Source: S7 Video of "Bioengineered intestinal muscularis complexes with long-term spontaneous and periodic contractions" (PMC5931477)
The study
The authors isolate intestinal muscularis cells (IMC; the mixed cells of the gut smooth muscle layers) from 3 to 7-day-old mice, culture them in a new serum-free "muscularis medium", and use drugs aimed at smooth muscle, interstitial cells of Cajal or neurons to test what each contributes to movement.

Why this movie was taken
It is the smooth muscle test with carbachol (CCh), a cholinergic agonist. Non-GFP C57BL/6 mouse IMC, day 28 in muscularis medium, phase contrast, no fluorescent marker, at 22-25 °C. One view at a time, spliced. Short version (00:00-00:47), then full version (00:47-04:05) of the same two tests: 50 µM at 40x (before 00:50-01:29, adding 01:29-01:32, after 01:32-02:33), then 10 µM at 100x, a separate sample (before 02:35-03:07, adding 03:07-03:10, after 03:10-04:05). Real time; no printed clock or scale bar. Text labels and arrows are overlaid.

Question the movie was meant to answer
Does the movement or shape of the cultured cells change when carbachol is added, and if so how, how soon and for how long?

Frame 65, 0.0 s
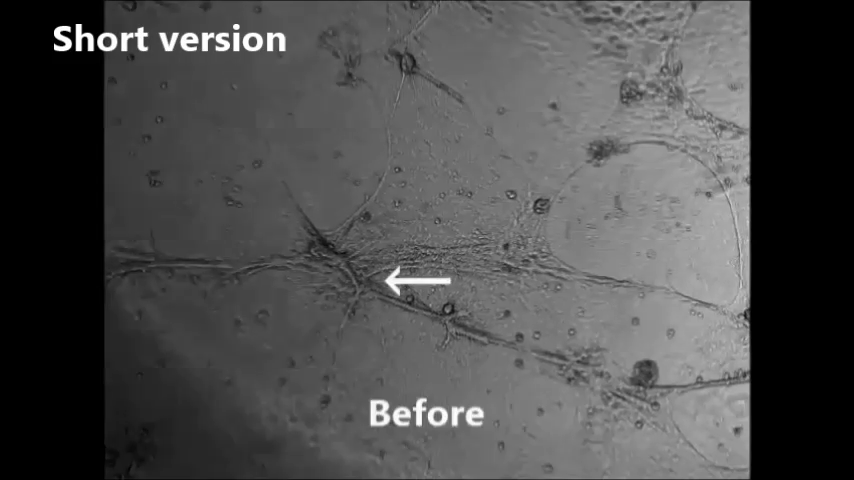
The mixed cells of the gut's muscle layers have, after 28 days, organised themselves into a network: cords and sheets of cells meet at nodes, pull across cell-poor gaps, and carry rounded clumps. With no marker, phase contrast cannot assign identities, but the long, aligned cords are probably smooth muscle bundles, with interstitial cells of Cajal (ICC), enteric neurons and glia, and fibroblast-like cells among them. The smooth curved edge of the large gap and the taut strands converging on the arrowed node suggest a network already under tension, anchored at a few points.

In the intact gut, ICC generate slow waves that pass to smooth muscle and open its L-type calcium channels; calcium entry then activates myosin through calmodulin and myosin light chain kinase. Motor neurons tune this with acetylcholine, which carbachol mimics while resisting cholinesterase. M3 receptors release stored calcium and sensitise the contractile machinery, while M2 and M3 receptors act together to open depolarising cation channels (PMC7831928). Carbachol can also act on ICC and on neuronal nicotinic receptors, so a response would not by itself isolate muscle.

The culture is undrugged here. A single frame cannot show whether this shape is rest or the middle of a beat; room temperature would probably slow any rhythm.

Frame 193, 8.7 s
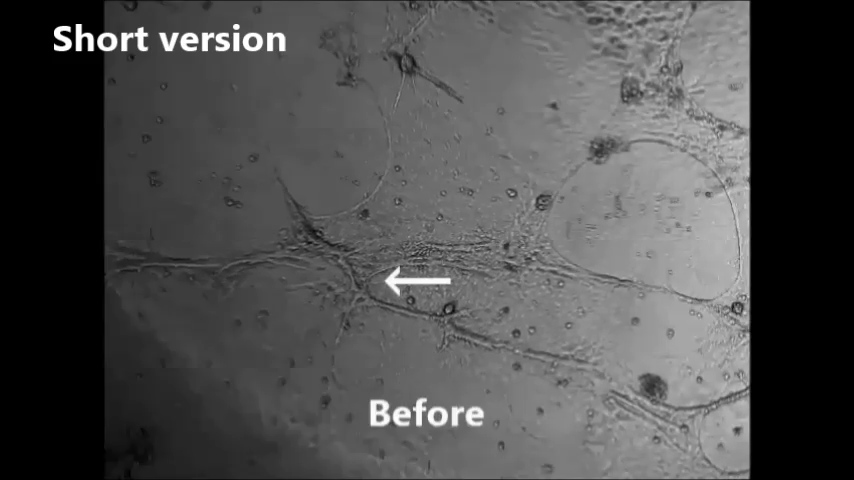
The network is contracting and relaxing by itself before any drug. The lower cord starts bunched, with its continuation beyond the large round clump straight. By 1.4 s that segment sags and the clump drops, at 2.9 s both are drawn back, and from 4.3 s they stay relaxed. From about 6.1 s the cells between the node and the large gap condense sharply, peak near 6.6 s, and spread again by 8 s. Loose cells away from the cords hold still, which excludes stage drift, while those sitting on the tissue are carried along with it.

The local bunching marks active shortening, probably smooth muscle firing calcium-driven contractions; the clump and gap edge are probably towed along. The two regions are out of step by about 3 s here, suggesting slow conduction, incomplete electrical coupling or several pacemaker sites. ICC are plausible drivers, but myogenic or neural activity could also produce this. Carbachol must therefore be judged against an already active baseline.

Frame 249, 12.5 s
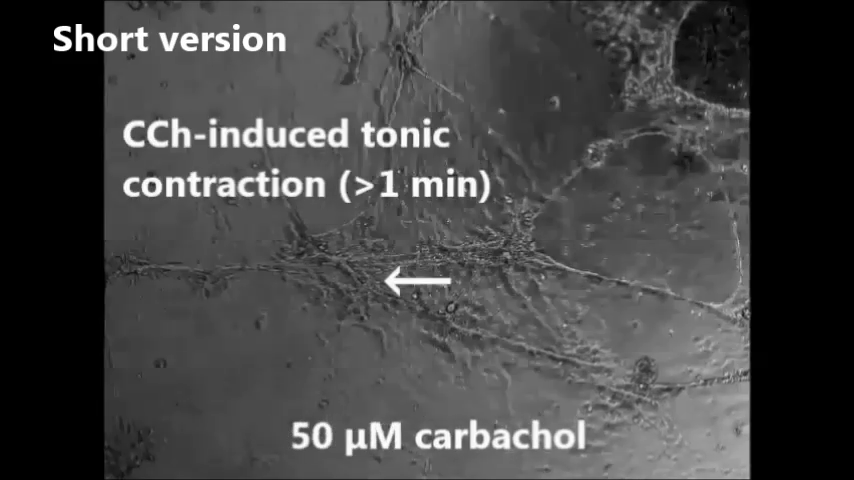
The network goes into a broad, coordinated contraction within about 1 s of the addition caption. The shadow of the incoming fluid crosses the field from 9.0 s, just before the caption. The segment beyond the lower clump is pulled straight by about 9.4 s, and the cells between the arrowed node and the large gap condense by 10.0 s. By 11.2 s they have gathered into a dense knot, pulling the gap's rounded margin into a corner and raising ridges in the surrounding sheet. Cords on both sides of the node straighten, and the shape holds to 12.5 s. The contrast reversal probably comes from disturbed fluid and focus, but cannot explain structures moving relative to each other.

Unlike the baseline beats, many regions shorten together, as expected if agonist reaches muscle directly instead of through patchy pacing. M3-driven calcium release plus calcium entry probably starts it; Rho kinase inhibition of myosin phosphatase could sustain it. ICC, neurons or fluid shear might contribute. "Tonic, >1 min" is the authors' caption; so far we see only seconds.

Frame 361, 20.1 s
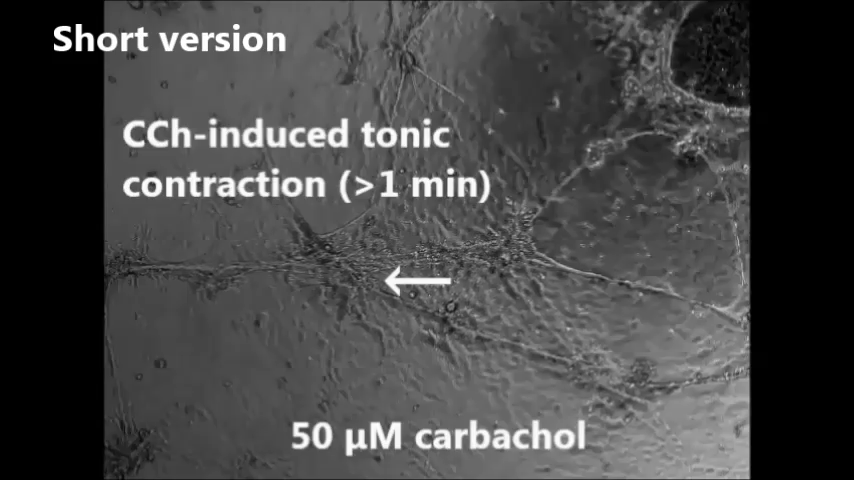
The muscle network is holding its contraction instead of relaxing. The dense knot stays drawn into the gap's corner and the cords leaving it stay straight from 12.5 to 20.1 s, about 9 s after the knot formed. The ridges and cell clusters look crisper, which may be focus recovering more than further shortening.

No baseline-like beat interrupts the hold at this sampling. Either sustained depolarisation has replaced phasic firing, or muscle already near its shortest cannot shorten visibly further.

Holding force needs less calcium than starting it. Underneath, store release has probably given way to calcium entry, with Rho kinase and protein kinase C restraining myosin phosphatase. Slowly detaching "latch" cross-bridges may help. Shape alone cannot show that force is still being generated.

Persistence after the addition disturbance has passed weakens fluid shear as a sustaining cause, though a mechanical trigger or partial detachment remains possible. Muscarinic block or washout would test this.

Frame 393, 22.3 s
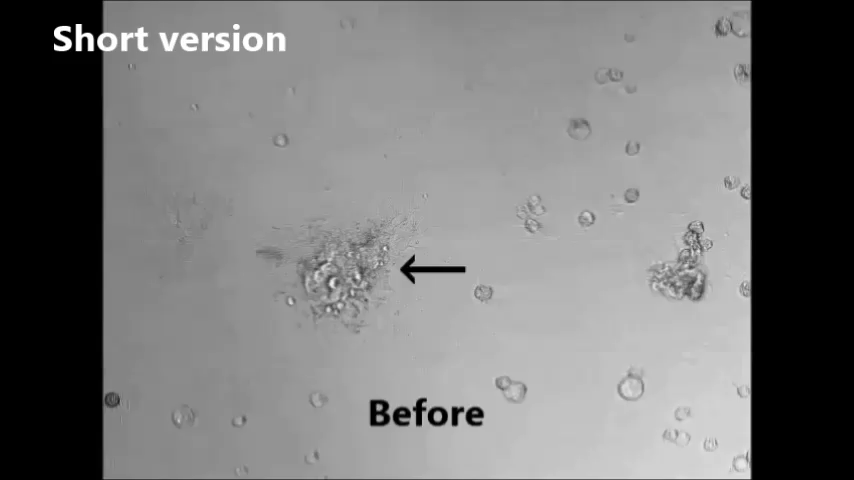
The muscle network did not relax here: the movie has moved to a separate, undrugged sample for the 10 µM test. The short version is edited, so the roughly 9 s hold I counted earlier was playback time and may understate the real duration.

This culture is organised differently. The arrowed cells form an isolated cluster, with rounded, refractile cells piled on a thin fringe of flattened cells, and no cords visibly link it to the smaller clump nearby. The fringe is probably where smooth muscle grips the dish, perhaps with ICC and neurons among it. The scattered round cells are probably loosely attached or dying, and make useful stationary references.

A small cluster can pull only against its own adhesions, so contraction should draw the fringe inward. In intact gut muscle, 10 µM carbachol is usually still near-maximal, so a weaker response could reflect this sample's architecture as much as dose. One frame cannot show whether it beats spontaneously.

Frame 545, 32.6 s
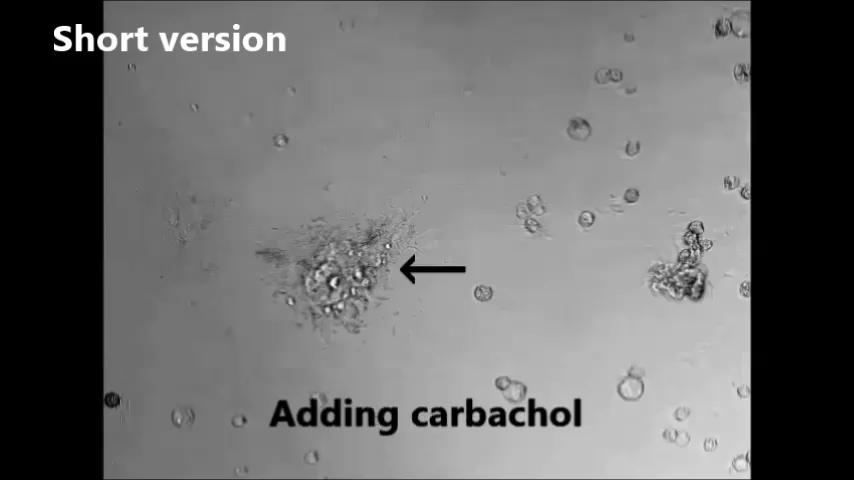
This small cluster also contracts on its own before the drug, and repeatedly. It condenses deeply near 24 s as its cells draw in from the arrowed side, loosens by 26 s, then gives two shallower beats near 27 and 30 s, each drawing opposite edges toward the centre. The loose cells and the nearby clump keep their places, so this is not drift. The faint outermost fringe stays put while the inner cells move, fitting muscle pulling against peripheral adhesions.

With no cords visibly linking it to other cells, the cluster probably contains its own pacemaker, whether ICC, self-exciting muscle or neurons. Intervals of about 3 s make a regular rhythm likely. A depolarisation opening L-type channels, then calcium being pumped out and myosin dephosphorylated, would explain each beat and recovery. The varying depth suggests that not every cycle recruits the same number of cells.

At 32.6 s carbachol is about to be added and the cluster is spread, so no response is visible yet. Starting relaxed leaves it room to shorten, but the next shortening must outlast a spontaneous beat to be attributed to the drug.

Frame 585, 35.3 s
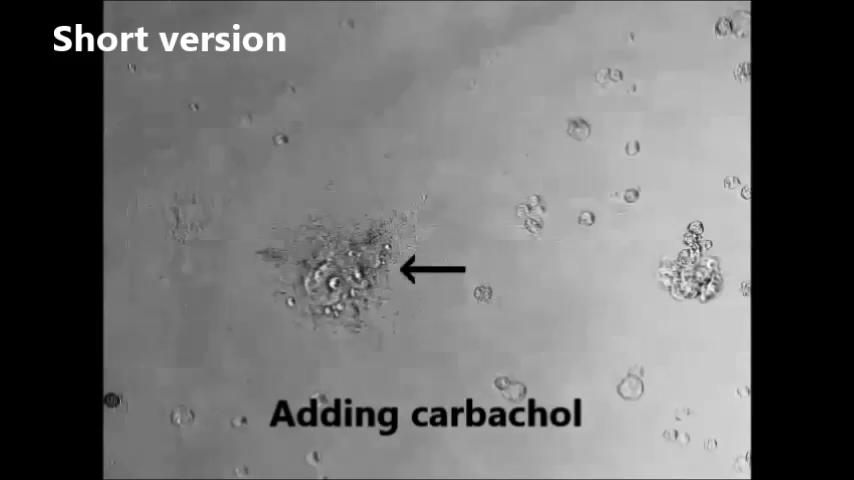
The arrowed cluster has not visibly contracted by about 3 s into the 10 µM addition: its inner cells remain spread and its fringe keeps its outline at 35.3 s. At 50 µM the network was already condensing within about 1 s of the caption. The lag could reflect slow mixing, lower receptor occupancy, or M3 signalling that has not yet released enough calcium to activate myosin, but the two samples are too different to pin it on dose.

The neighbouring clump swings toward the arrowed cluster by 34.0 s, parting from the rounded cells beside it, then ends up slightly farther away and reshaped. This is probably a weakly attached mass being rocked by the added fluid, though its own contraction cannot be excluded. I should no longer use it as a stationary reference; the scattered round cells still serve.

The arrowed cluster's steadiness suggests firmer adhesion, and that this flow alone did not trigger lasting shortening. Dimming from about 33.2 to 34.6 s could hide a spontaneous beat, which would be due about then.

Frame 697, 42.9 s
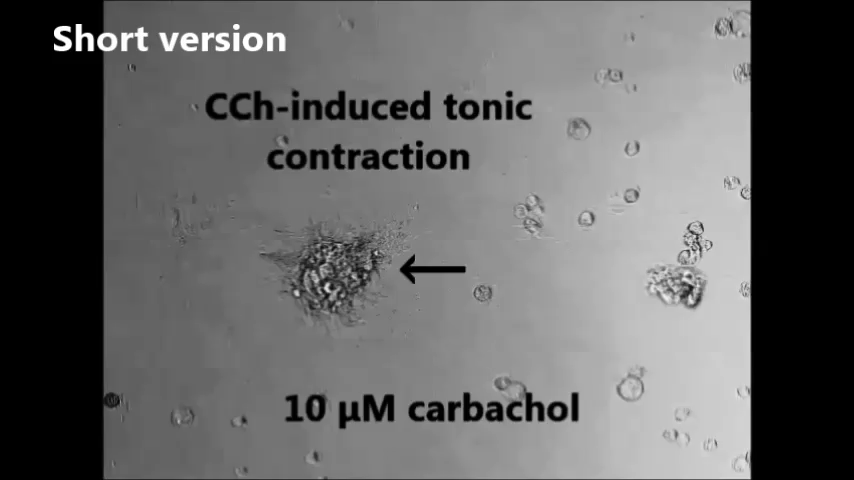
The arrowed cluster now contracts and does not let go, the delayed response missing at 35.3 s. From about 36.5 s its cells draw in from the arrowed side, much as in a spontaneous beat and about when one would be due. They slacken only slightly near 38 s, then tighten past the depth of a beat from about 39 s, forming a compact, crowded mass by 42.9 s. The far left tip of the fringe barely moves while fine radial strands stand out around the mass, probably processes drawn taut between shortening muscle and its adhesions.

With baseline beats only about 3 s apart, a shortening that deepens for over 6 s cannot be a single beat, so carbachol is the likelier cause. The drug may have acted first on a beat already under way, preventing its relaxation. The slow climb fits gradual drug arrival and M3 signalling, with calcium entry and restrained myosin phosphatase then holding phosphorylation up; ICC or neurons could still contribute.

The neighbouring clump shifts again by 36.6 s, then stays put. Flow still explains that best, whereas the cluster's contraction deepens after the disturbance has settled and loose cells remain still.

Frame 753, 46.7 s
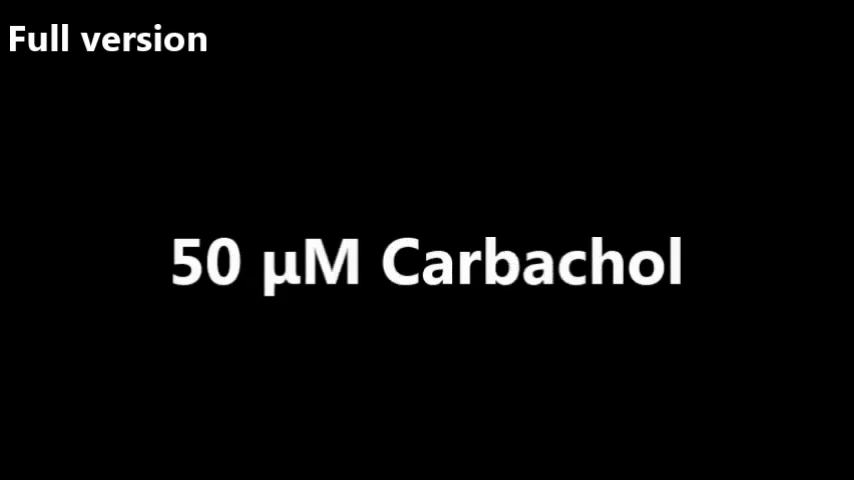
No cells are in view from 43.5 to 46.7 s, so this interval adds nothing about the muscle. The cluster given 10 µM was still compact when last seen at 42.9 s, and neither sample has yet been seen to relax under carbachol.

The full version replays the same two tests, so a matching response will confirm timing but will not be a replicate. Its longer recordings can settle what the edited clips could not: how regular the spontaneous beats are, the true lag after addition, and whether shortening holds for the roughly one minute filmed afterwards.

A lasting hold would fit continued calcium entry with restrained myosin phosphatase. A slow slackening would instead suggest muscarinic receptor desensitisation or falling calcium, since carbachol resists cholinesterase and should not be cleared quickly. Beats returning on top of the shortening would mean that pacing survives the drug.

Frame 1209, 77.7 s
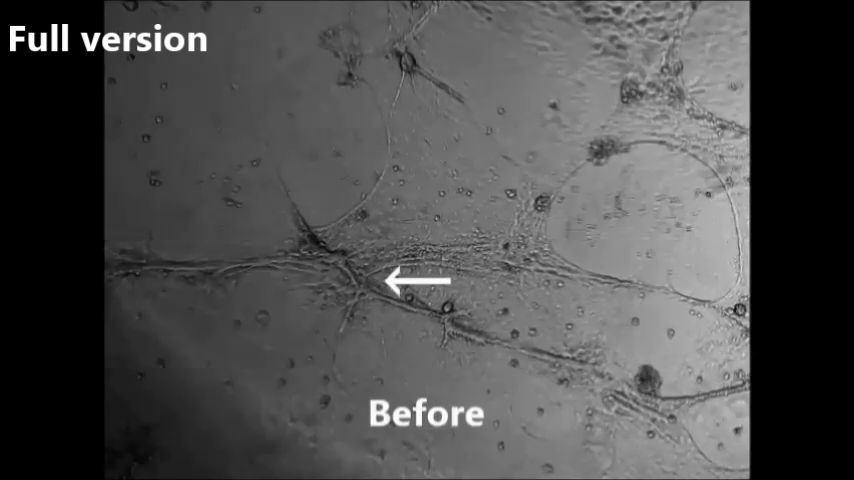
The muscle network beats rhythmically before carbachol, with no lasting contraction across about 26 s. Cells beside the large gap condense about every 3.7 s, eight times from 49.8 to 76.0 s, each time pulling its margin into a corner and spreading again. The lower cord bunches at nearly the same rate, about 17 per minute, from 51.7 to 76.9 s, drawing the segment beyond its round clump straight. Isolated loose cells hold still throughout.

Each gap beat is followed by one lower-cord beat, so the two regions keep a one-to-one rhythm instead of firing independently. The delay is not fixed: about 2 s at first, it shrinks to about 1 s by 76 s. That fits loosely coupled pacemakers, or conduction whose delay changes; mechanical tugging between regions could also help to entrain them. ICC, self-exciting muscle or neurons could set the rhythm. Each beat probably ends as calcium is pumped out and myosin is dephosphorylated, letting elastic cords and matrix restore the shape.

Carbachol must therefore either outlast a cycle of under 4 s or stop it, since the gap's corner alone also forms spontaneously.

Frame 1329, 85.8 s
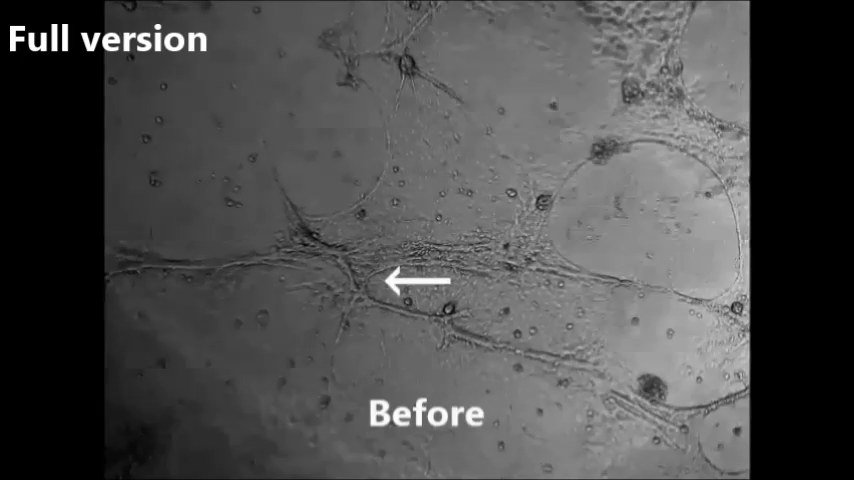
The network's rhythm becomes uneven just before the drug. The lower cord, still partly shortened at 77.7 s, lets its round clump sag by 79.0 s, bunches and draws the segment beyond straight at 80.4 s, then relaxes from 81.8 s and gives no further clear beat by 85.8 s. The cells beside the large gap miss a cycle: after a beat at 76.0 s they stay spread until a sharp one near 84.1 s, about 8 s later, and have largely spread again by 85.8 s. This order and timing match the opening 8.7 s, so it is the same footage and not new evidence of repeatability.

Relaxation within about 1.4 s suggests phasic firing, with calcium entry quickly ended and myosin dephosphorylated. The skipped cycles could be failed conduction between regions or a pacemaker that slowed; the roughly 4 s separating these two peaks is not a fixed regional delay.

Just before carbachol, both regions are relaxed, leaving room for a drug-induced shortening to show, but the lower cord is also overdue for a beat, so an early contraction there could be partly spontaneous.

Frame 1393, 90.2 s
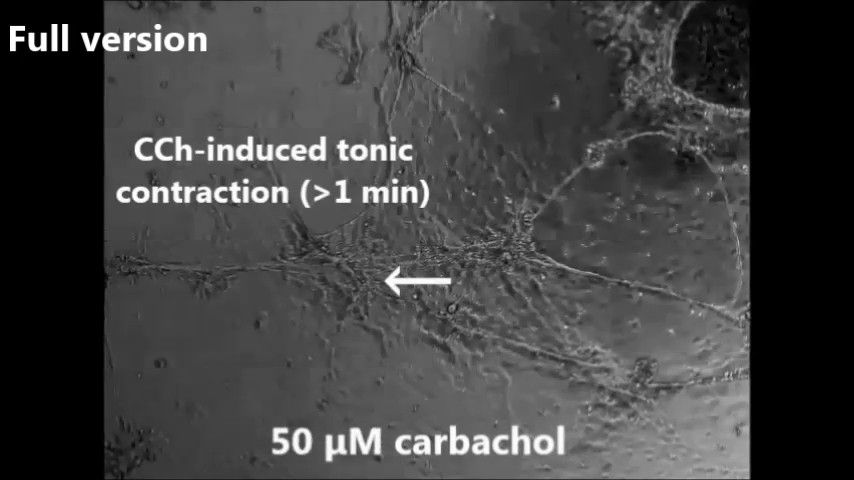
The network's regions stop taking turns and contract together. Fluid shadow enters the field at about 86 s, and at 86.5 s, as addition is captioned, the network is still relaxed. By 86.9 s the segment beyond the lower clump is drawn straight; the cells beside the large gap condense from 87.4 s and reach the depth of a spontaneous beat by about 88 s. By 88.8 s ridges fan through the sheet and the upper strands look taut, and at 90.2 s the gap's margin is stretched into a straight line from knot to clump. This is the earlier footage again, so it refines the timing without replicating the result.

Both regions settle close to the shape reached at the peak of their spontaneous beats. The drug therefore seems mainly to hold the muscle at full beat shortening and to recruit the sheet around it. Adhesions or the muscle's shortest length may set that limit, so shape could understate force.

Onset within about 1 s of the caption is quick for M3 calcium release alone, so the drug may have arrived with the first fluid. Flow, or the lower cord's overdue beat, could also have started it. Recruitment over the next 3 s fits agonist reaching many cells.

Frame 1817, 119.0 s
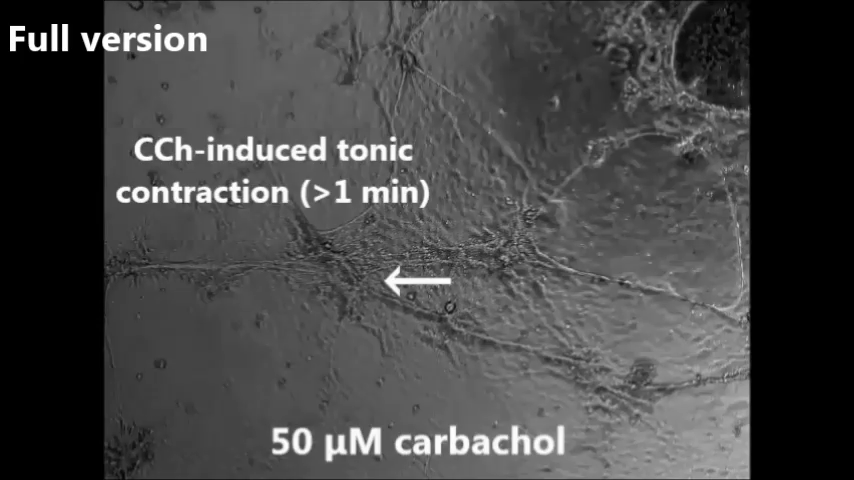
The muscle network holds its shortening for the whole interval, now about 32 s since the start. The knot stays packed in the gap's corner and the cord leaving it stays straight, moving far less than in any baseline beat. At baseline the gap cells usually beat every 3.7 s; here no beat-sized movement appears for about 20 s, so phasic cycling is suppressed or mechanically hidden. A coincident spontaneous beat may have helped start this, but cannot explain its length. In mouse ileal muscle cells, carbachol also suppresses voltage-gated calcium current (PMC7831928), which could help silence beats while depolarisation and calcium sensitisation hold tone.

The hold is not uniform. From about 112 s the lower cord eases, lengthening by roughly a third of its baseline beat swing by 116 s, then draws in again by about 119 s. That is probably slight relaxation followed by a small, slow contraction. A short spur and strand at the gap's margin also become clearer, perhaps through changing tension or focus.

The network as a whole shows little slackening. Continued calcium entry with restrained myosin phosphatase, perhaps aided by latch bridges, remains the likeliest basis.

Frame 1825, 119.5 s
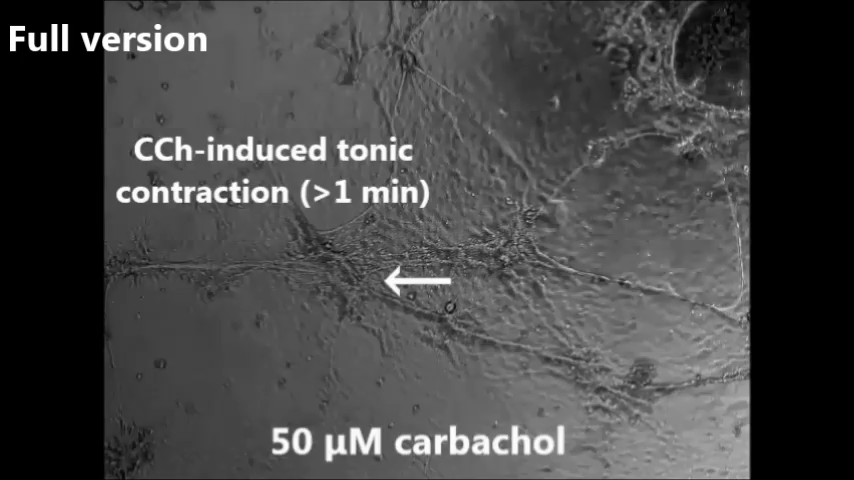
The muscle network stays shortened, with no visible change over this half second: the knot, the cord leaving it, the gap's stretched margin and the spur all keep their positions, and the slight brightness changes are no larger than frame-to-frame flicker.

So short an interval adds almost nothing to the roughly 32 s hold. It does show that no part of the network is visibly twitching or slipping at this moment, but a baseline beat takes seconds, so half a second cannot tell whether slow phasic activity persists. A still outline fits muscle whose sustained myosin activation is balanced by its adhesions and the stretched cords, though it cannot show how much force is being generated. The remaining recording, to about 153 s, is the better test of whether the muscle slackens.

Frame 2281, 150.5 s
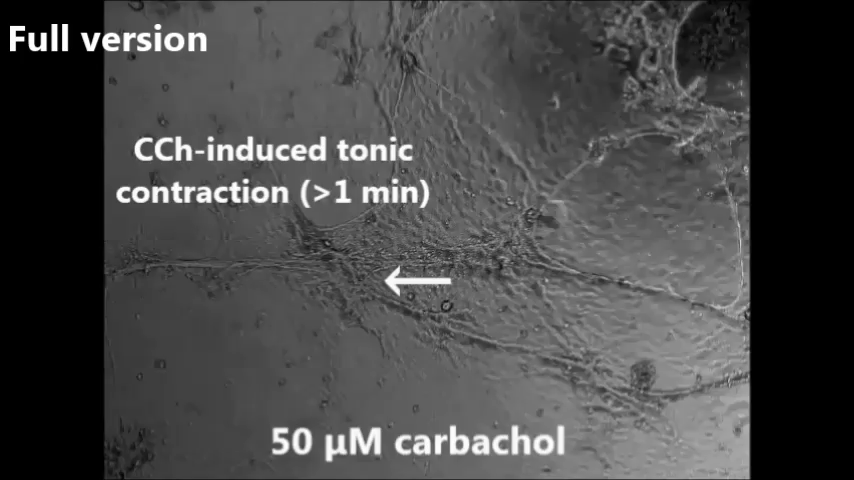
The muscle network keeps much of its shortening to 150.5 s, about 63 s after onset, supporting the authors' ">1 min", but its regions now differ. The cells beside the gap stay close to their contracted position, with the clump at the knot's edge and the main cords nearly still; the knot looks only a little less dense.

The lower cord, by contrast, has recovered about half of its shortening and is beating again. From about 133 s it draws in weakly, then more clearly near 139 and 147 s, its two ends moving toward each other and apart, while the knot barely moves. Each beat is about a quarter of the baseline swing and they come roughly 7-8 s apart, about half the earlier rate. Because the ends move in opposite directions, drift or focus cannot explain this.

Pacing therefore survives the drug, or returns through it, on top of sustained tone. Muscarinic suppression of calcium current may weaken each beat, and partial receptor desensitisation or falling calcium may let beats re-emerge; in cultured mouse ICC, an herbal extract acting partly through M3 receptors likewise depolarised the cells and slowed pacing (PMC10357445). Shape cannot show how much force remains, and a slipping adhesion could add to the cord's lengthening.

